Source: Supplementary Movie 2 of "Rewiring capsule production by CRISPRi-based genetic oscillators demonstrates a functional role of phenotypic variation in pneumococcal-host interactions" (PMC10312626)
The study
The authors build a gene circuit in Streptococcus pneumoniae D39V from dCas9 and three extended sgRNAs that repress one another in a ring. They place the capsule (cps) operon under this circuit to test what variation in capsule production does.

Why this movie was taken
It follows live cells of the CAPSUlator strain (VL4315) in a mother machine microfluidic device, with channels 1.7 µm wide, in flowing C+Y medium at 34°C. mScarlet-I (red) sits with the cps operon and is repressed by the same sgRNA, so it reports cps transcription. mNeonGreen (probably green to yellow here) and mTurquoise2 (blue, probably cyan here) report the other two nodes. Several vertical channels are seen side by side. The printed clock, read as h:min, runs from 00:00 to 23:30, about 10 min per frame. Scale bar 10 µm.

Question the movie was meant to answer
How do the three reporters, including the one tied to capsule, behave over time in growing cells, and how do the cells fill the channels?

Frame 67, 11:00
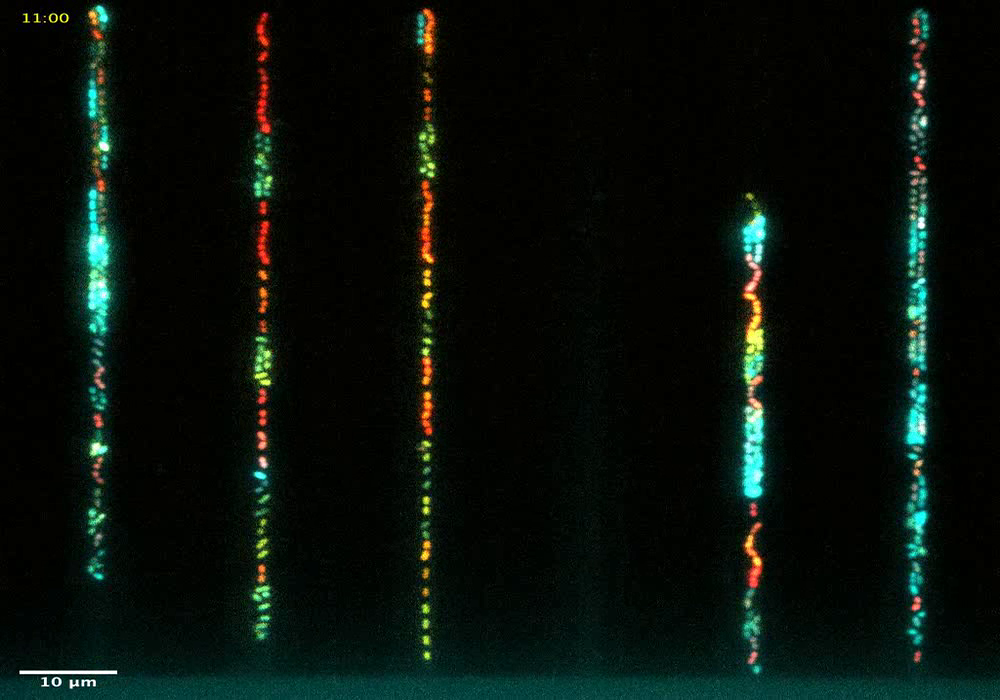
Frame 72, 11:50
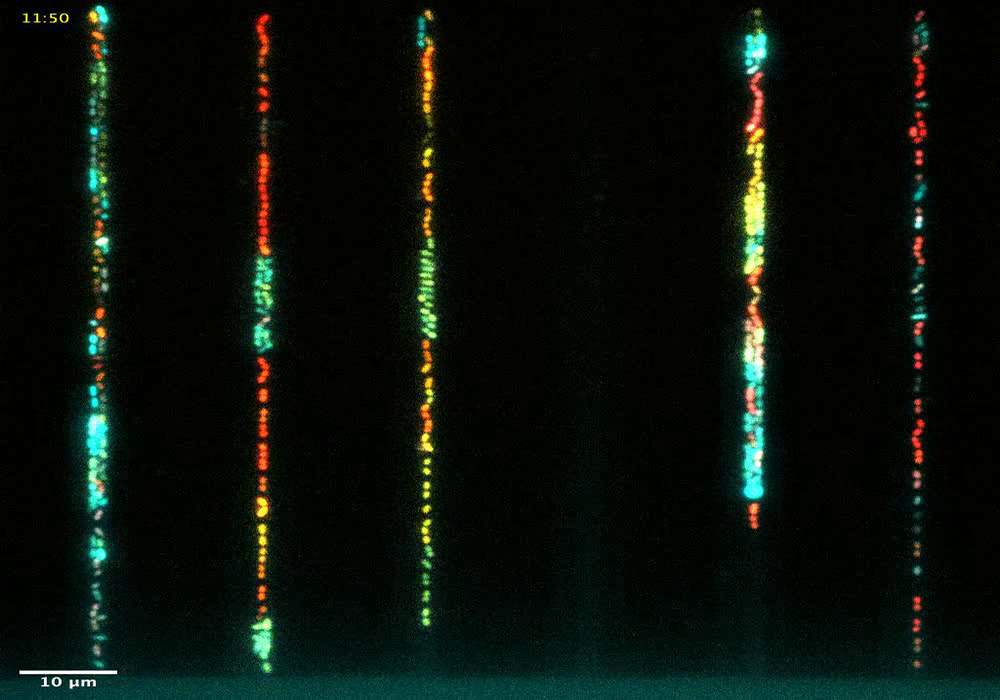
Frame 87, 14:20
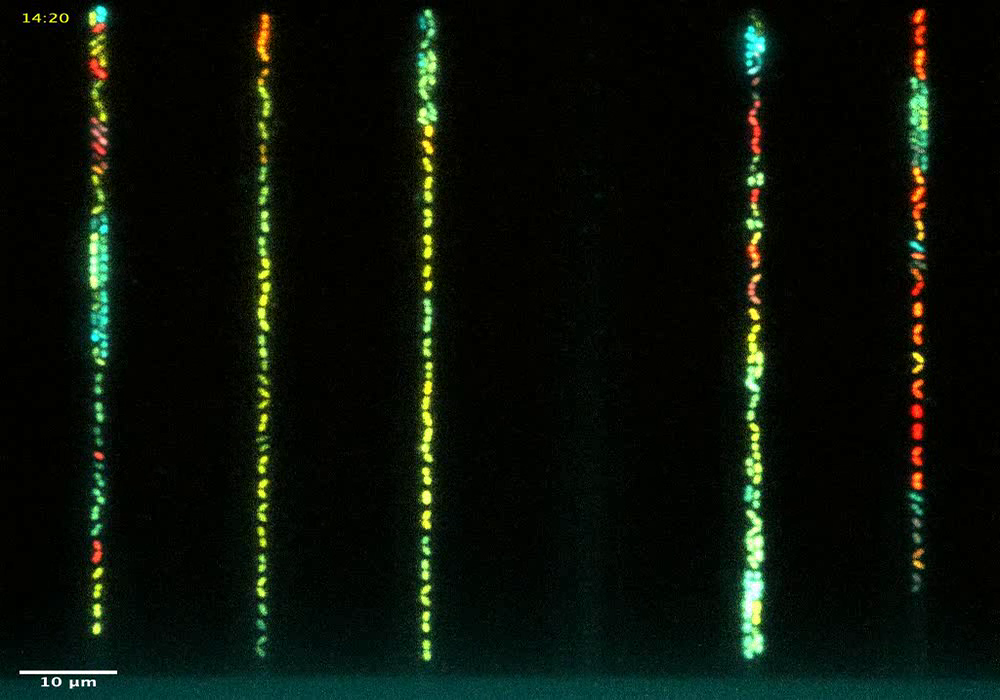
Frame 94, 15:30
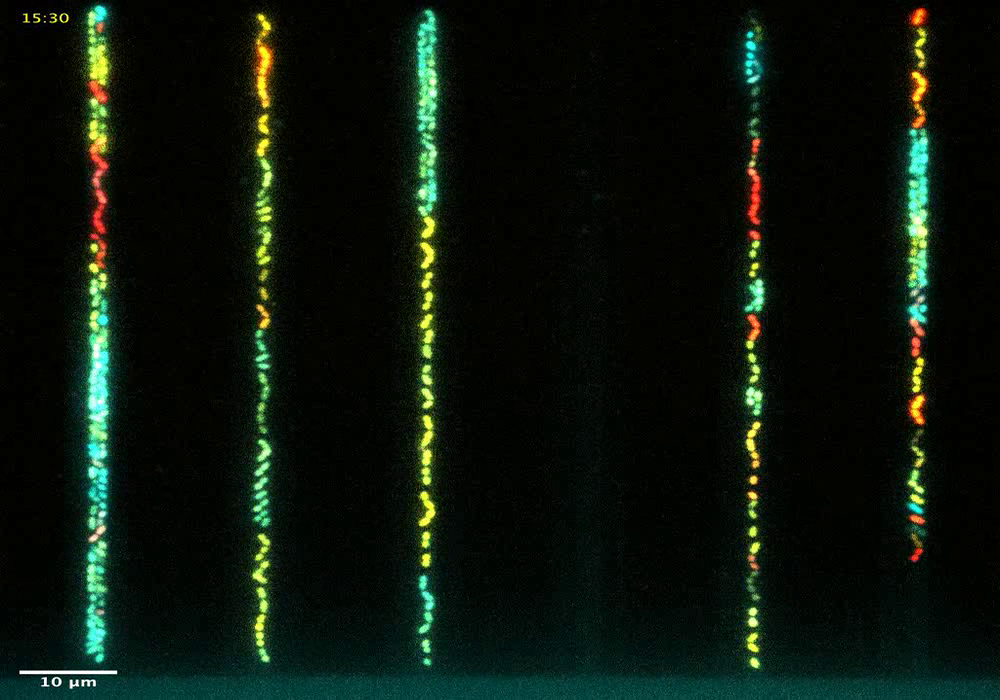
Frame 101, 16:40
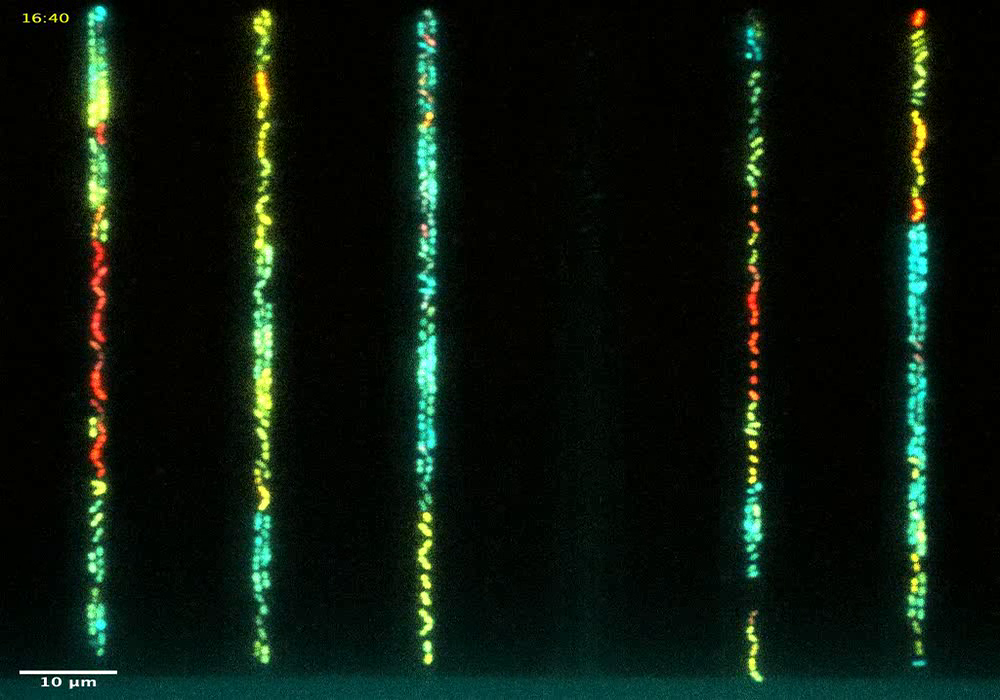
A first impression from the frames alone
MTurquoise2-rich clumps act as plugs that hold back and compress cells behind them. Frames: in the short column the edge of a dense mTurquoise2-rich clump barely moves for over an hour while cells behind it crowd and brighten, then the cells spread once it leaves. In the alternating-block channel the inner edge of a similar cluster is nearly fixed, mScarlet-I-rich cells crowd into slanted pairs behind it, then relax to single file by 15:30. No mScarlet-I-rich run was noticed holding as a plug. Inference: cells with little capsule may stick to each other or to the wall and jam the channel, so the circuit state of a few cells could control the mechanics and retention of their neighbours.

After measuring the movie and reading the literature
One swollen bacterium briefly corks a growth channel
In one of five channels, a single ballooned pneumococcus about as wide as the channel sat still for about 90 minutes while neighbours piled up behind it, but another hold-up was led by cells bright in the capsule reporter and a similar one occurs in a strain drawn as always capsulated, so the movies do not show that low capsule is the cause.

What could not be tested comes first. There is no movie here of the capsule-null, always-off or always-on strains, no capsule stain in the channels and no force measurement. The cause of any hold-up is therefore inference.

One of the two named examples is a real plug. In the short column a bright front stays in place for about 90 minutes, slips and leaves by 13:00. Cells behind it become more numerous, packed and bright, and loosen after release. The front looks like one smooth undivided oval rather than a clump, followed by eye from 08:40; its width grows from 1.1 to about 2 µm in a 1.7 µm channel, the late figures inflated by glare. The column was already still at 09:20-09:50, when the cell was only 1.2-1.6 µm wide. Swelling may follow the stall rather than cause it.

The second example is misread. The slanted red and yellow pairs lie outside the cyan cluster, and cluster and outer chain stop and slip together.

Three holds with crowding behind were found in the two movies, without an exhaustive search. Two are cyan-led. One, in the alternating channel at 02:10-03:20, has a front that turns red, though it sits at a height where several channels held early on, so a fixed site is possible. Of nine whole-column stalls, seven have outer cells with more blue than red on display, which favours the first reader, but no matched base rate exists. Comparing stalled with moving intervals channel by channel shows no significant colour difference either way, with low power.

The other movie gives a partial control. Its strain is drawn as capsulated in every state, yet in one of four occupied channels an enlarged cyan group holds for most of 45 frames, with slips, while yellow cells crowd behind, then leaves. That strain also lacks lytA. In the authors' stained cells mTurquoise2 does not follow capsule (R2 0.00026) while mScarlet-I does (0.52). "mTurquoise2-rich" does not mean "little capsule".

The best account is mechanical sticking and slipping in a narrow channel, as described for E. coli with tilting, multiple rows, broadening and sudden release. What remains is one measured case of a rounded coccus at the front. The paper passages and figures I opened report only packing; Fig. 1, Fig. 3 and Ext. Fig. 1 were not opened. Counting swollen cells by reporter state in the control strains, using the phase images the Methods describe, would settle whether the circuit matters.

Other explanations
1. Low-capsule, mTurquoise2-rich cells stick and jam (first reader): about 12%. For: 2 of 3 crowding holds cyan-led; 7 of 9 stalled fronts with blue above red (no base rate); capsule mutants adhere better to plastic and epithelial cells. Against: blue fraction of the front, stalled minus moving, is -0.060, -0.014, +0.007, +0.014, -0.031 in five channels (p 0.07, 0.70, 0.81, 0.73, 0.13), so no blue excess, though power is low; one red-led hold; repeat in a strain drawn capsulated; mTurquoise2 uncorrelated with capsule, R2 0.00026, against 0.52 for mScarlet-I. Low mScarlet-I, not high mTurquoise2, would be the proper marker.
2. Double-row packing of small cells raises wall contact: about 13%. For: crowded rows behind all 3 holds. Against: crowding increases after the hold starts, and a single-file outer chain is still in x 918.
3. Fixed channel defect: about 8% at y 496 (the cork also paused at 557); quite possible for the early holds at y 185-210 in several channels, which include the red-led one. If so, that counterexample weakens.
4. Image artefact: under 2%.
5. Pressure or flow pulses may cause sudden releases: not testable.

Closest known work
PMC5938360 (Front Microbiol 2018, opened as passages): E. coli in dead-end channels; wall attachment plus growth in 100 µm and longer channels gives pressure, tilting, multiple rows, cell broadening and sudden release. Same: all those features. Left as new: one apparently single, rounded coccus at the front, one measured case. PMC10312626 (opened as passages) and PMC10656556 (opened as passages): same experiment, packing only. PMC13424743 and PMC6274349 seen only in searches, not opened. Searches in checks showed no closer case; they match only titles and abstracts.

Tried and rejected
Colour-threshold tracking of the x 918 cluster jumped between blocks, discarded. First flow run timed out; the reduced one recovers the known plug but mismatches large displacements. The swollen-cell script missed the oval in frames 55, 56, 62-64 and 66 (checked against), dropped. Pooled red fraction, still versus moving (0.282/0.277, 0.263/0.279, 0.383/0.360, 0.305/0.265, 0.365/0.290), is confounded by depth and the inner tip; x 263 goes the other way. Front colour test: red difference +0.005 to +0.069, p 0.08-0.95, so neither colour is shown to stall more. A check output was cut after frame 128 of movie 1. Could not run: base rate of front colour for the 9 episodes, width of the movie 1 object, count of swollen cells by reporter state.

